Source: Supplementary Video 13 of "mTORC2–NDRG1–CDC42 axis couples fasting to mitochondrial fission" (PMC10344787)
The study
The authors use mouse liver and cultured cells to ask how fasting and lipid supply, acting through the kinase complex mTORC2 and its downstream target NDRG1, affect mitochondrial shape and function.

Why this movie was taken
It tests whether the small GTPase CDC42 matters for how NDRG1 behaves around mitochondria. Live NIH3T3 mouse fibroblasts were treated with siRNA against Cdc42 (siCdc42) and express wild-type NDRG1 tagged with mCherry (red). Mitochondria are stained with MitoTracker Green (green), loaded for 30 min in serum-free medium before imaging. Cells without red signal show mitochondria only. A companion movie shows control-siRNA cells. Single confocal planes, 63x objective, one panel with both channels merged. The methods give one frame per 27 s for dual-channel imaging, over 10 min; this file has 12 frames with no printed clock, so its exact span is unsure. No scale bar is visible. A thin white box marks a region of interest; the paper's figure shows magnified insets.

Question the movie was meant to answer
When Cdc42 is silenced, how do NDRG1 and mitochondria behave relative to each other over time, and does mitochondrial shape or number change where they meet?

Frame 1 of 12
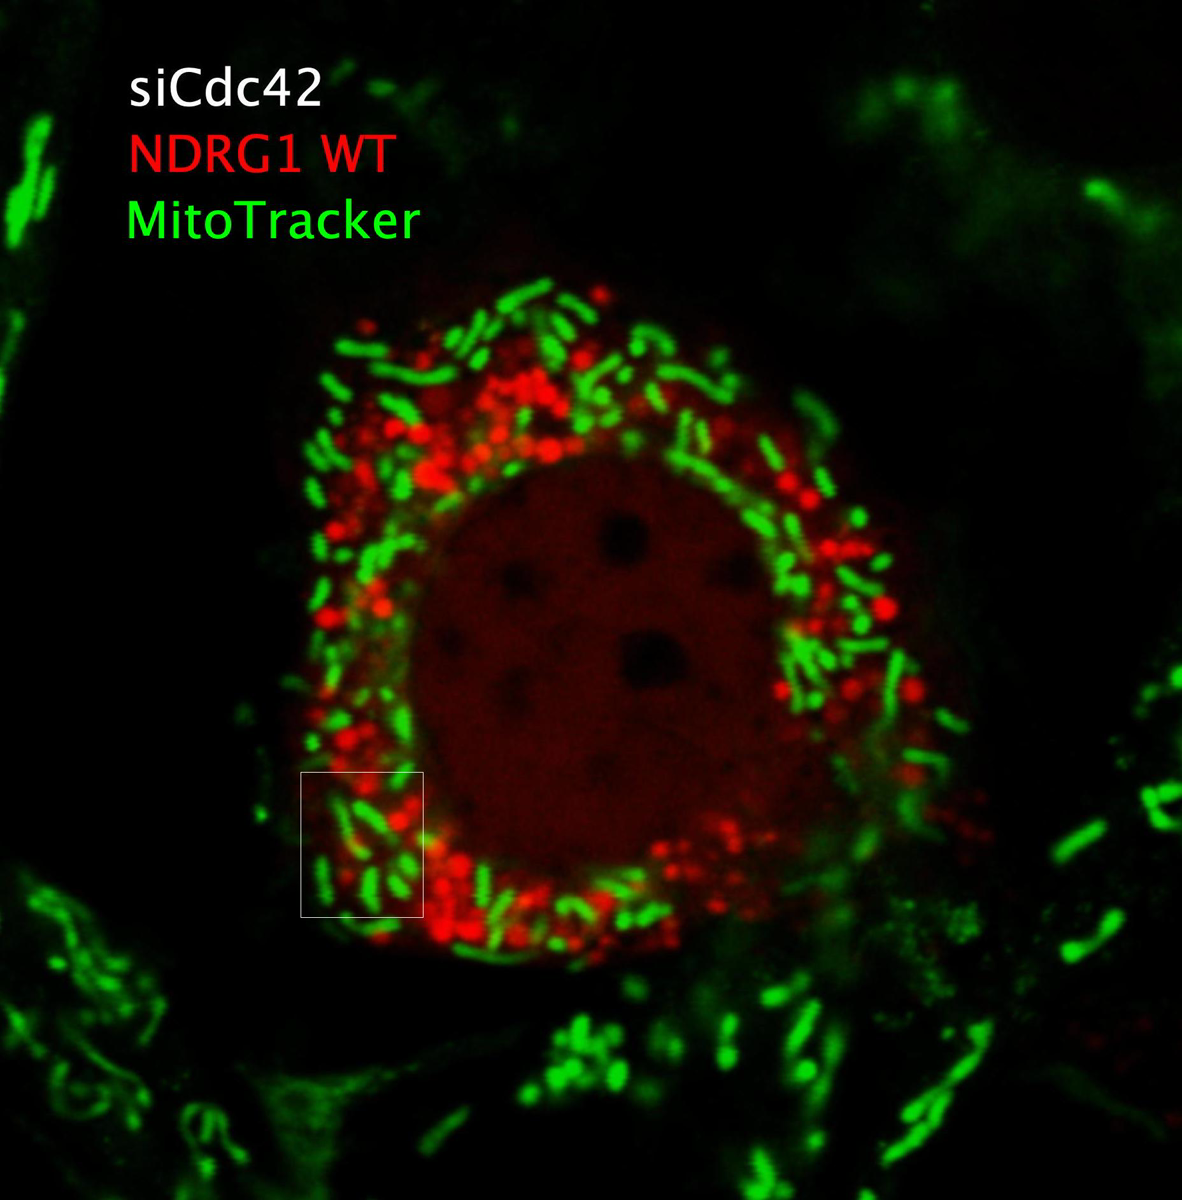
A fibroblast continually remodels its mitochondria: in general, DRP1 cuts them, often where ER tubules and actin constrict the tubule, while mitofusins and OPA1 rejoin them. NDRG1 is a cytosolic and membrane-associated protein phosphorylated downstream of mTORC2, and CDC42 is a GTPase best known for directing actin assembly. With Cdc42 silenced, the experiment asks whether NDRG1 still reaches mitochondria and whether they then divide.

One cell here expresses NDRG1-mCherry. The protein is concentrated in round puncta, singly and in clusters, packed around the nucleus among the mitochondria. These are probably vesicles such as endosomes or lysosomes, though overexpression aggregates are possible. A weaker diffuse pool fills the nucleus but spares the nucleoli.

This cell's mitochondria are already mostly short, separate rods. In the boxed region several rods lie near NDRG1 puncta, and one slender rod overlaps NDRG1 signal near its end; one optical plane cannot distinguish a true contact from crowding. Neighbours lacking visible NDRG1 range from long, curved tubules to short rods, so short mitochondria cannot be attributed to NDRG1 alone; serum-free loading or knockdown may contribute, and some rods may be longer tubules leaving the plane. A single frame cannot show whether any mitochondrion is dividing, nor how complete the knockdown is.

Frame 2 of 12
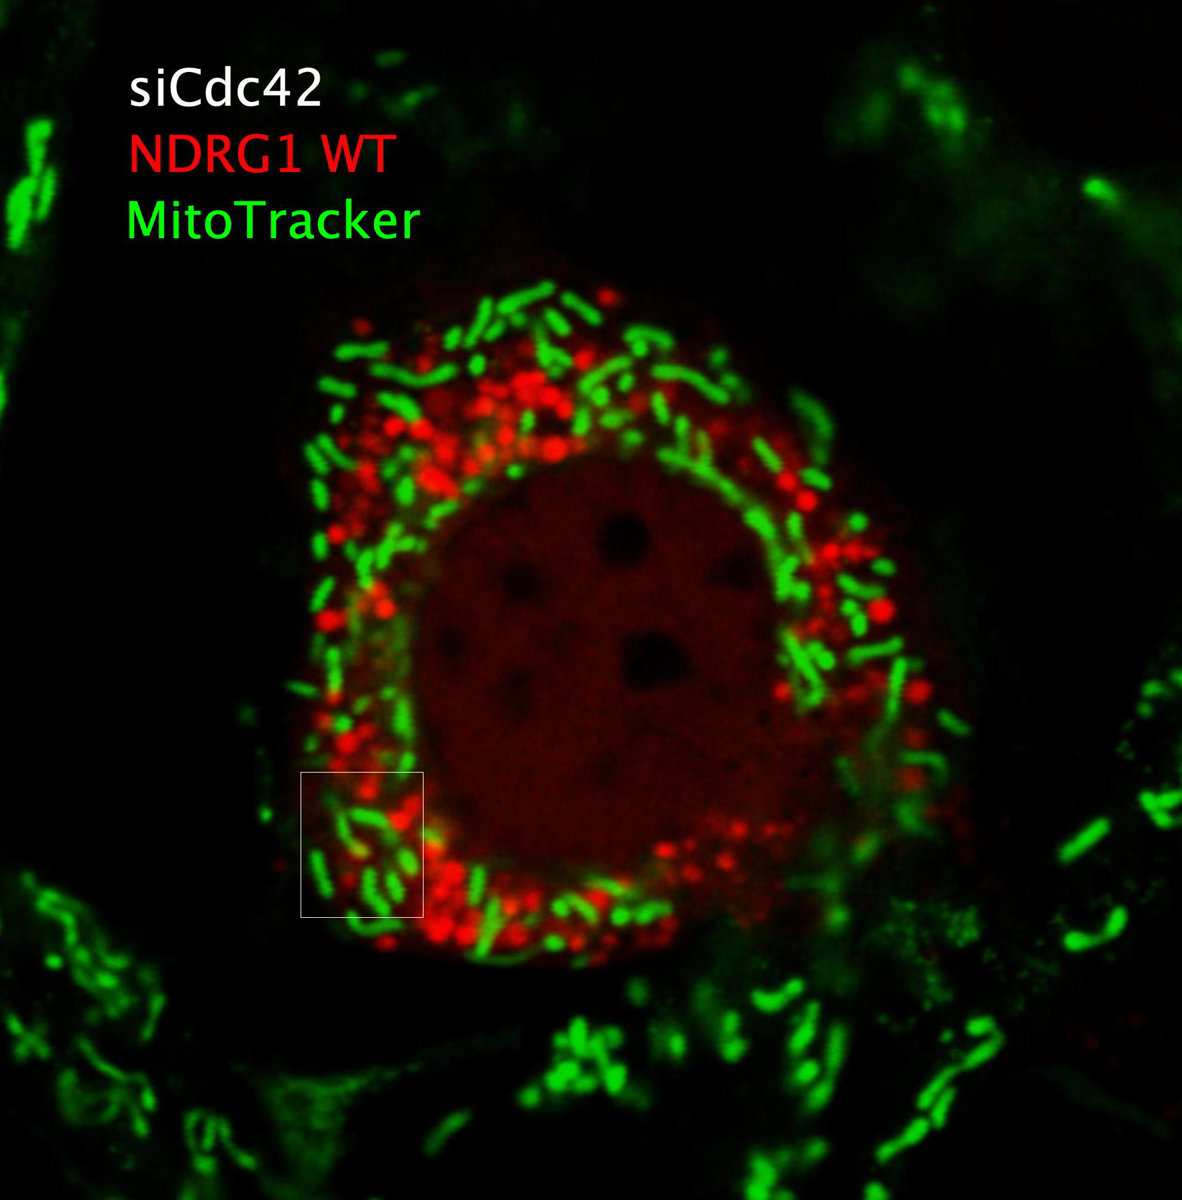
The mitochondria jostle in place over this interval, with no convincing division. Most rods around the nucleus can be matched to their earlier positions, having tilted, bent or slid by less than their own length. Such short movements probably reflect brief motor pulls and cytoplasmic agitation, though focus shifts also make rods seem to lengthen or fade.

NDRG1 largely keeps its punctate distribution. The large clusters barely move, while smaller puncta beside the lower nuclear edge rearrange more, as mobile vesicles would, which slightly favours vesicles over fixed aggregates.

In the boxed region, the slender rod still overlaps NDRG1 near its lower end and remains in one piece, so this proximity has not led to a cut so far. Its upper part lies close to the neighbouring rod, which has tilted toward it, but a dimmer gap still separates the two, so this is a near approach rather than a join. The rod's extreme upper tip fades, probably by tilting out of the plane. One interval cannot show whether losing CDC42 prevents division.

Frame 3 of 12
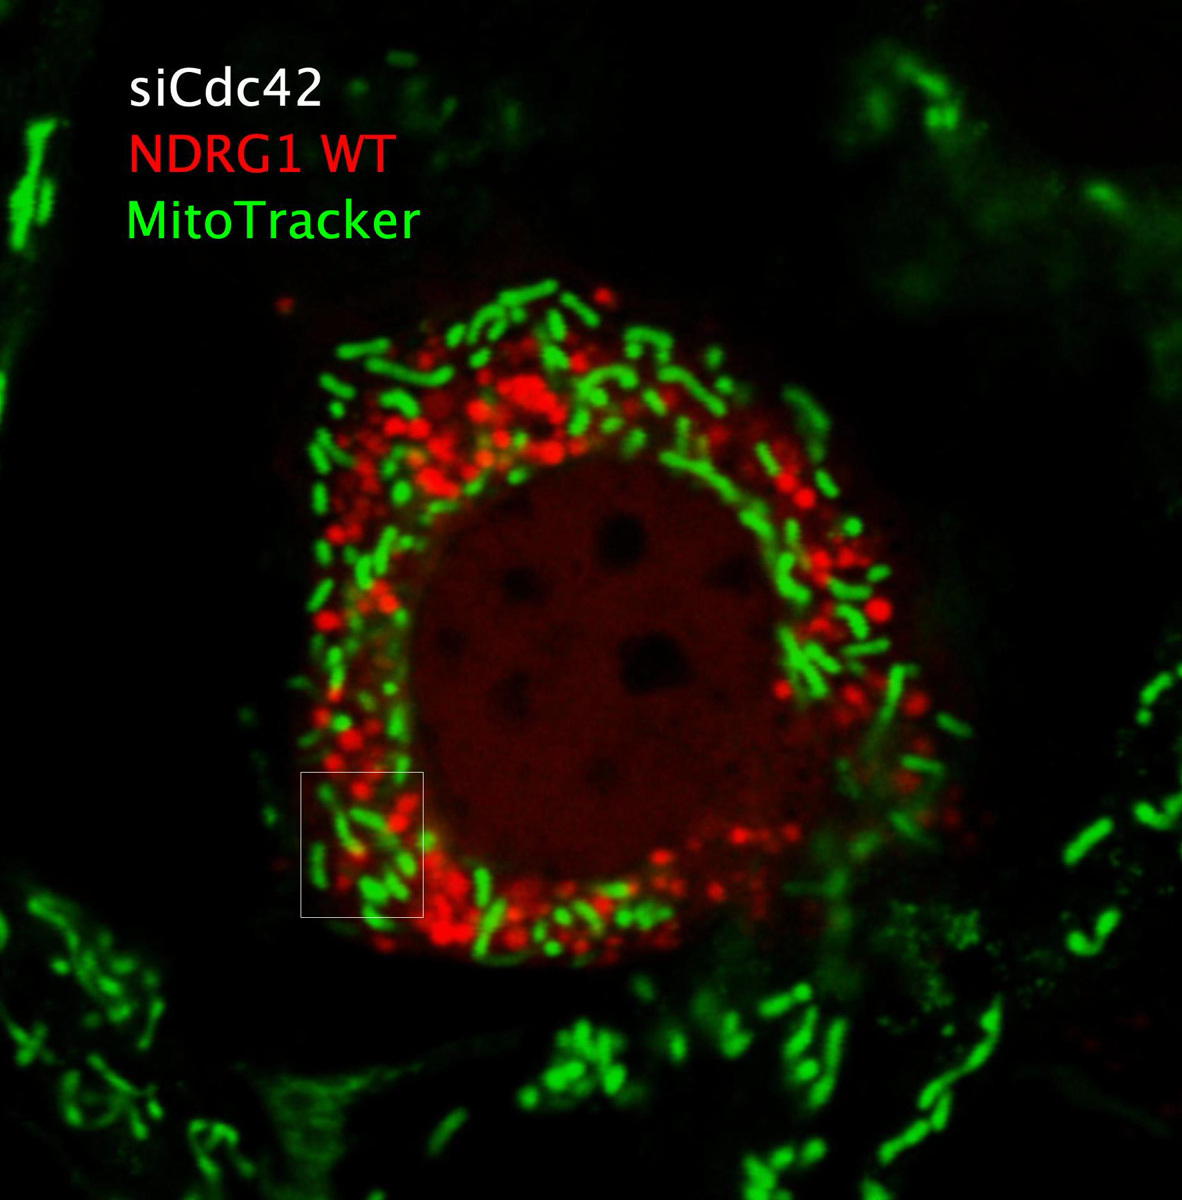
The near approach in the boxed region relaxes: the slender rod and its neighbour keep a clear gap, so nothing here suggests they fused. The slender rod still overlaps NDRG1 near its lower end with no cut there, so this association has outlasted two intervals. The opposite end now shows a dimmer neck below a separate bright tip. It could be narrowing there or undulating through the focal plane, and no NDRG1 punctum marks the neck. Whether NDRG1 is tethered at the lower end or simply trapped by crowding remains open.

NDRG1 again shows two behaviours. Its large clusters mostly hold their places, while small puncta along the lower nuclear edge and to the right of the nucleus change spacing. A lone punctum that sat at the upper-left margin is gone, and one of similar brightness appears several punctum diameters farther out. It was probably carried outward, though one could have left the plane as another entered. This mobility further supports vesicles, probably moved by microtubule motors.

Under the nucleus, several mitochondria now look like short rods or dots, and a thin curved one looks shorter. Division is possible, but tilting out of the plane would look the same.

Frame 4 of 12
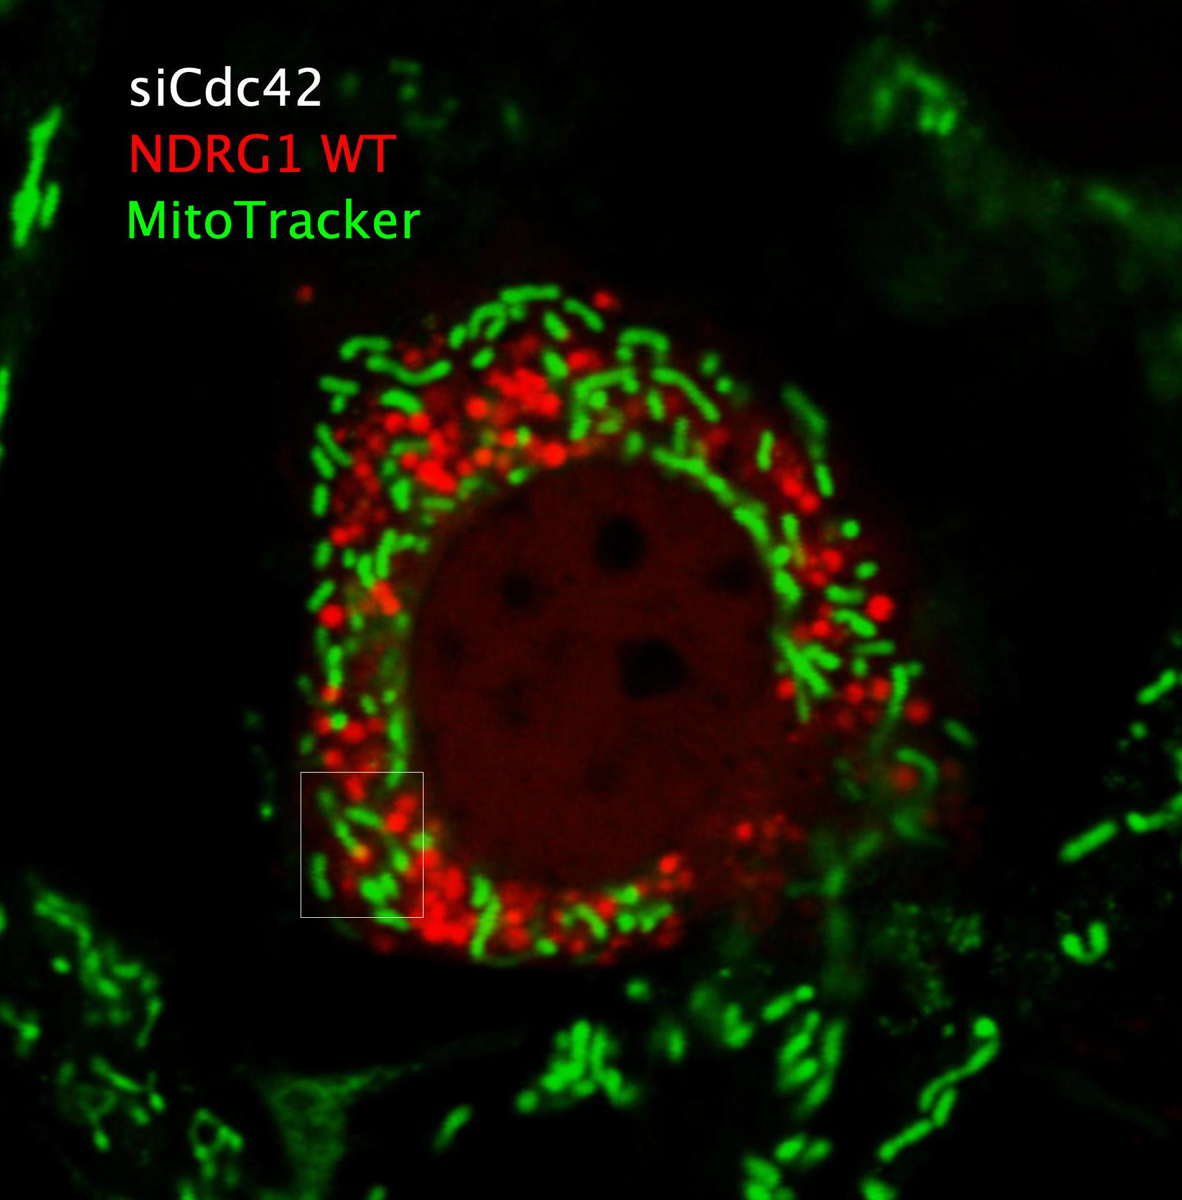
The mitochondria still change posture more than they change number. Under the nucleus, where I raised possible division, some of the dots and short rods now give way to a bent rod. This favours tilting through the focal plane over fragmentation, although end-to-end fusion could look the same.

In the boxed region, the slender rod keeps NDRG1 at its lower end, now as a brighter, more distinct punctum, and no cut appears there. The persistence makes chance passage less likely, but does not prove tethering. Its upper tip is still set off by a dim neck, away from NDRG1, so that narrowing has neither healed nor clearly become a cut. Beside it, only a faint haze links the neighbouring rod to the segment below it. The two were clearly apart in the first frame and came close only in the last one, so they are probably separate mitochondria that approached and are parting, rather than one that divided.

The lone peripheral punctum shifts sideways and slightly closer to the main cluster, and small puncta at the lower right nuclear edge regroup, again as mobile vesicles would, while the big clusters barely move.

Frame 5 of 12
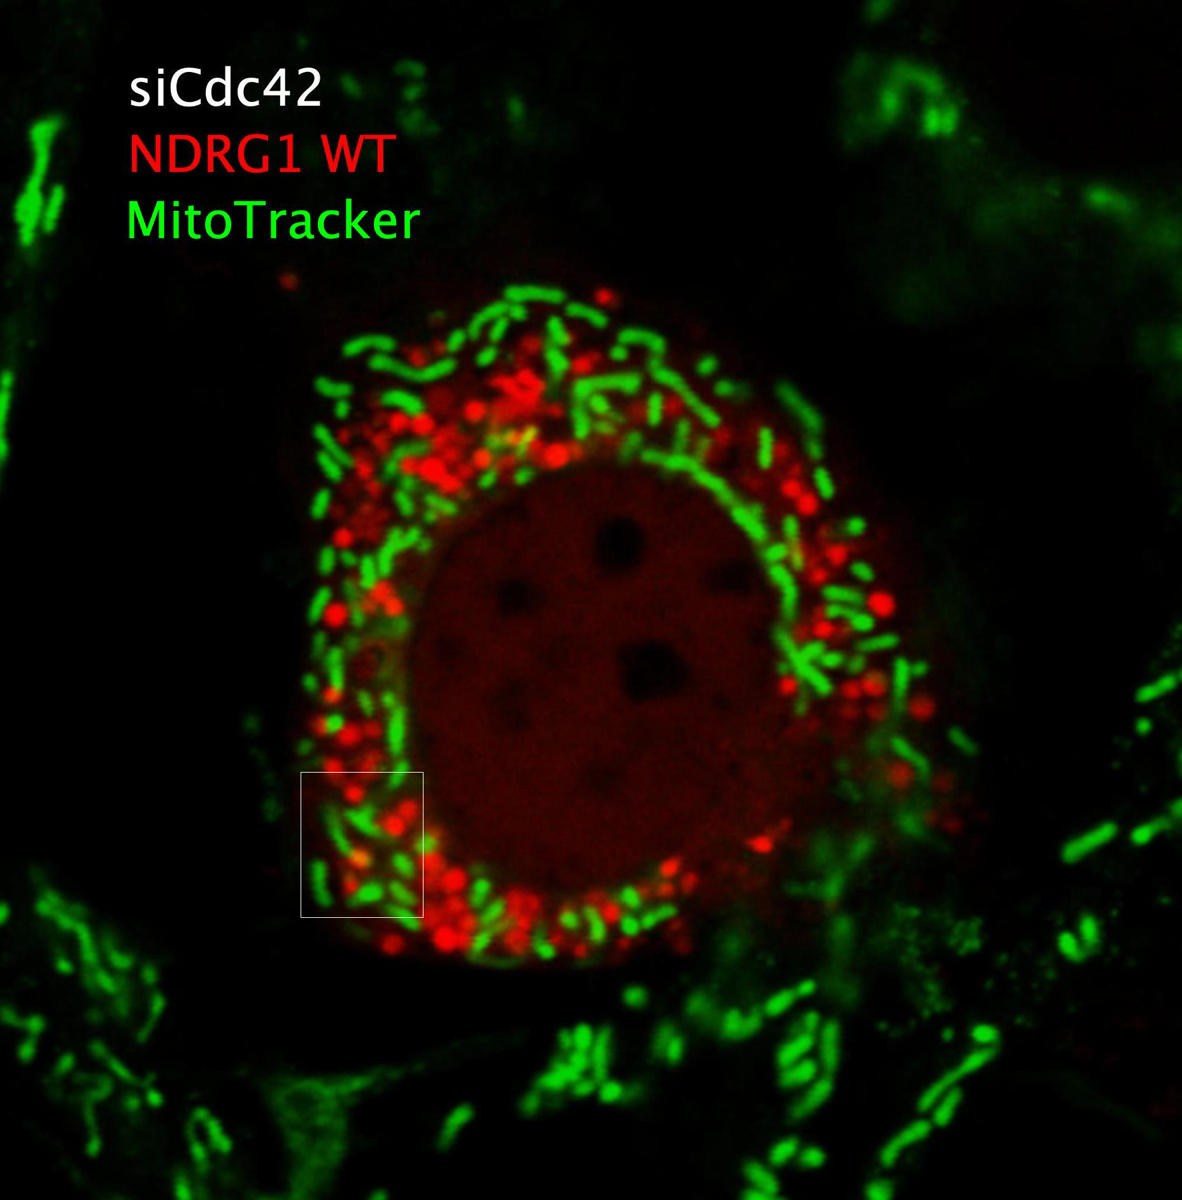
The mitochondria again shift and tilt without a convincing division. Under the nucleus, the bent rod from the last frame has given way to short, separate pieces. That back-and-forth suits one or more rods rocking through the focal plane better than progressive fragmentation, although a real cut cannot be excluded.

In the boxed region, the slender rod remains whole with NDRG1 still overlapping its lower end. The dim neck near its upper tip has gone, which favours undulation through the plane over a cut there. Staying together while both shift slightly makes a lasting association with NDRG1 more plausible, but at this site it has not led to a visible cut. The gap below the neighbouring rod widens back to what it was in the first frame, as expected of two separate mitochondria.

NDRG1 puncta remain mobile: the lone peripheral one reverses and moves outward, and at the lower right nuclear edge a loose group is replaced by one bright, elongated spot, through clustering, fusion or movement into focus. Left of the nucleus, a faint NDRG1 ring suggests a vesicle's limiting membrane, favouring vesicles over solid aggregates.

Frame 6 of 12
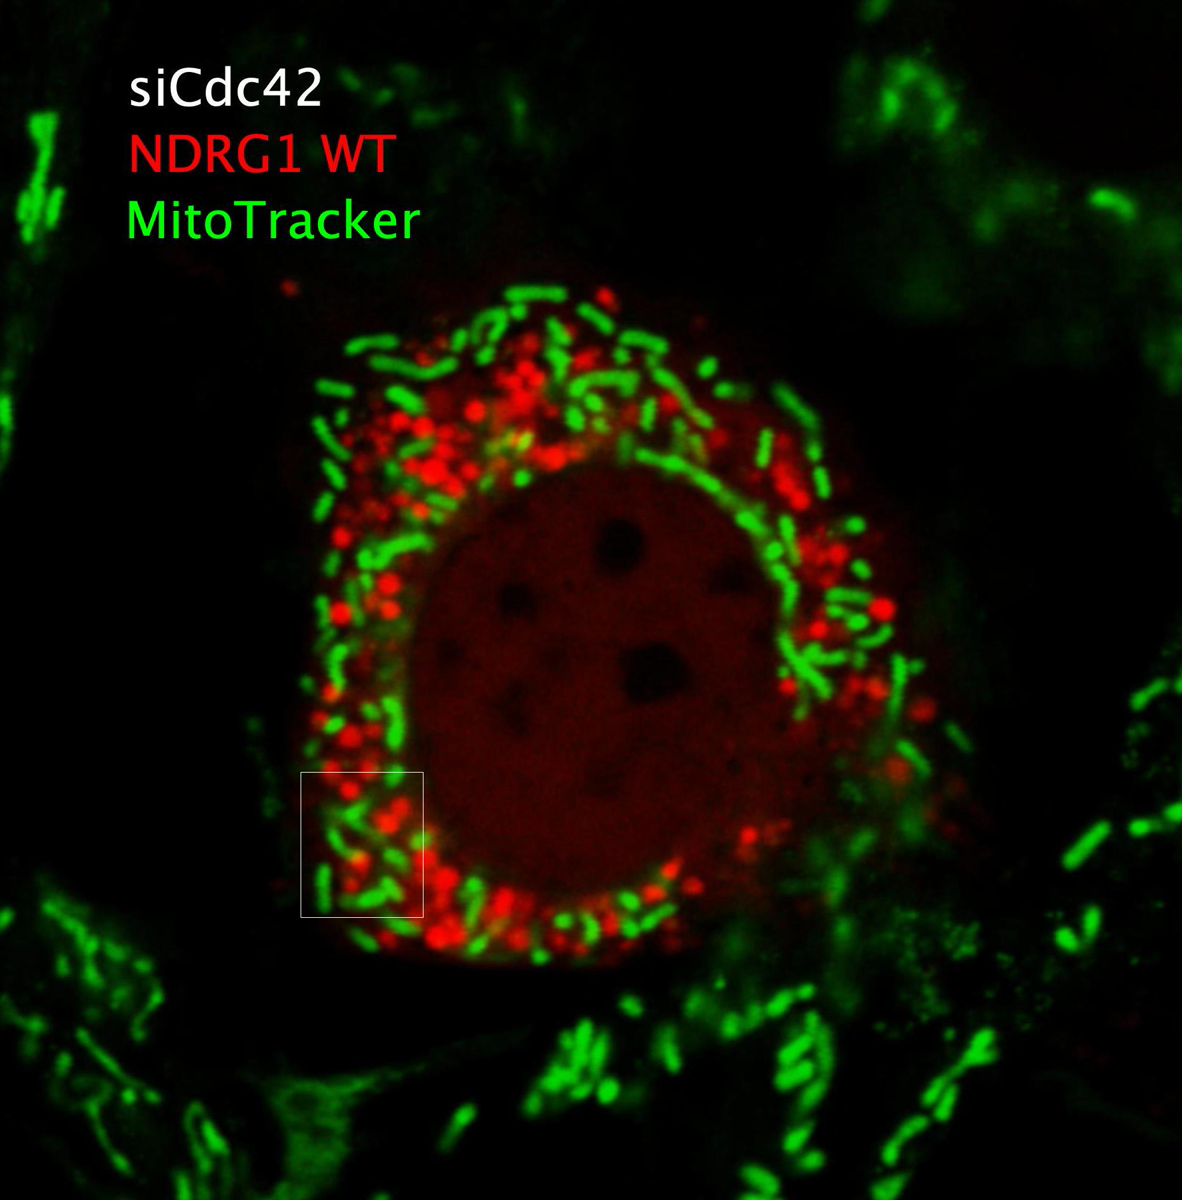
The mitochondria change their contacts again. Along the left nuclear edge just above the box, a perinuclear mitochondrion whose dim tail had reached a short piece below it now ends bluntly, with a gap between them. The same two pieces were already apart in the first three frames and drew close only in the last two, so this is better read as two mitochondria that approached and parted than as a division. No NDRG1 punctum clearly marks the gap.

In the boxed region, the slender rod looks shorter and its upper end lies close to a now-branched neighbour. The loss is away from NDRG1, which stays at the lower end but sits slightly more beside the tip, as a vesicle would. Lower in the box, short pieces now form a bent shape, by contact, overlap or fusion.

The elongated NDRG1 spot at the lower right nuclear edge resolves into a round punctum with fainter ones beside it, favouring temporary clustering over fusion. The faint ring is no longer distinct, so it remains weak evidence for vesicles.

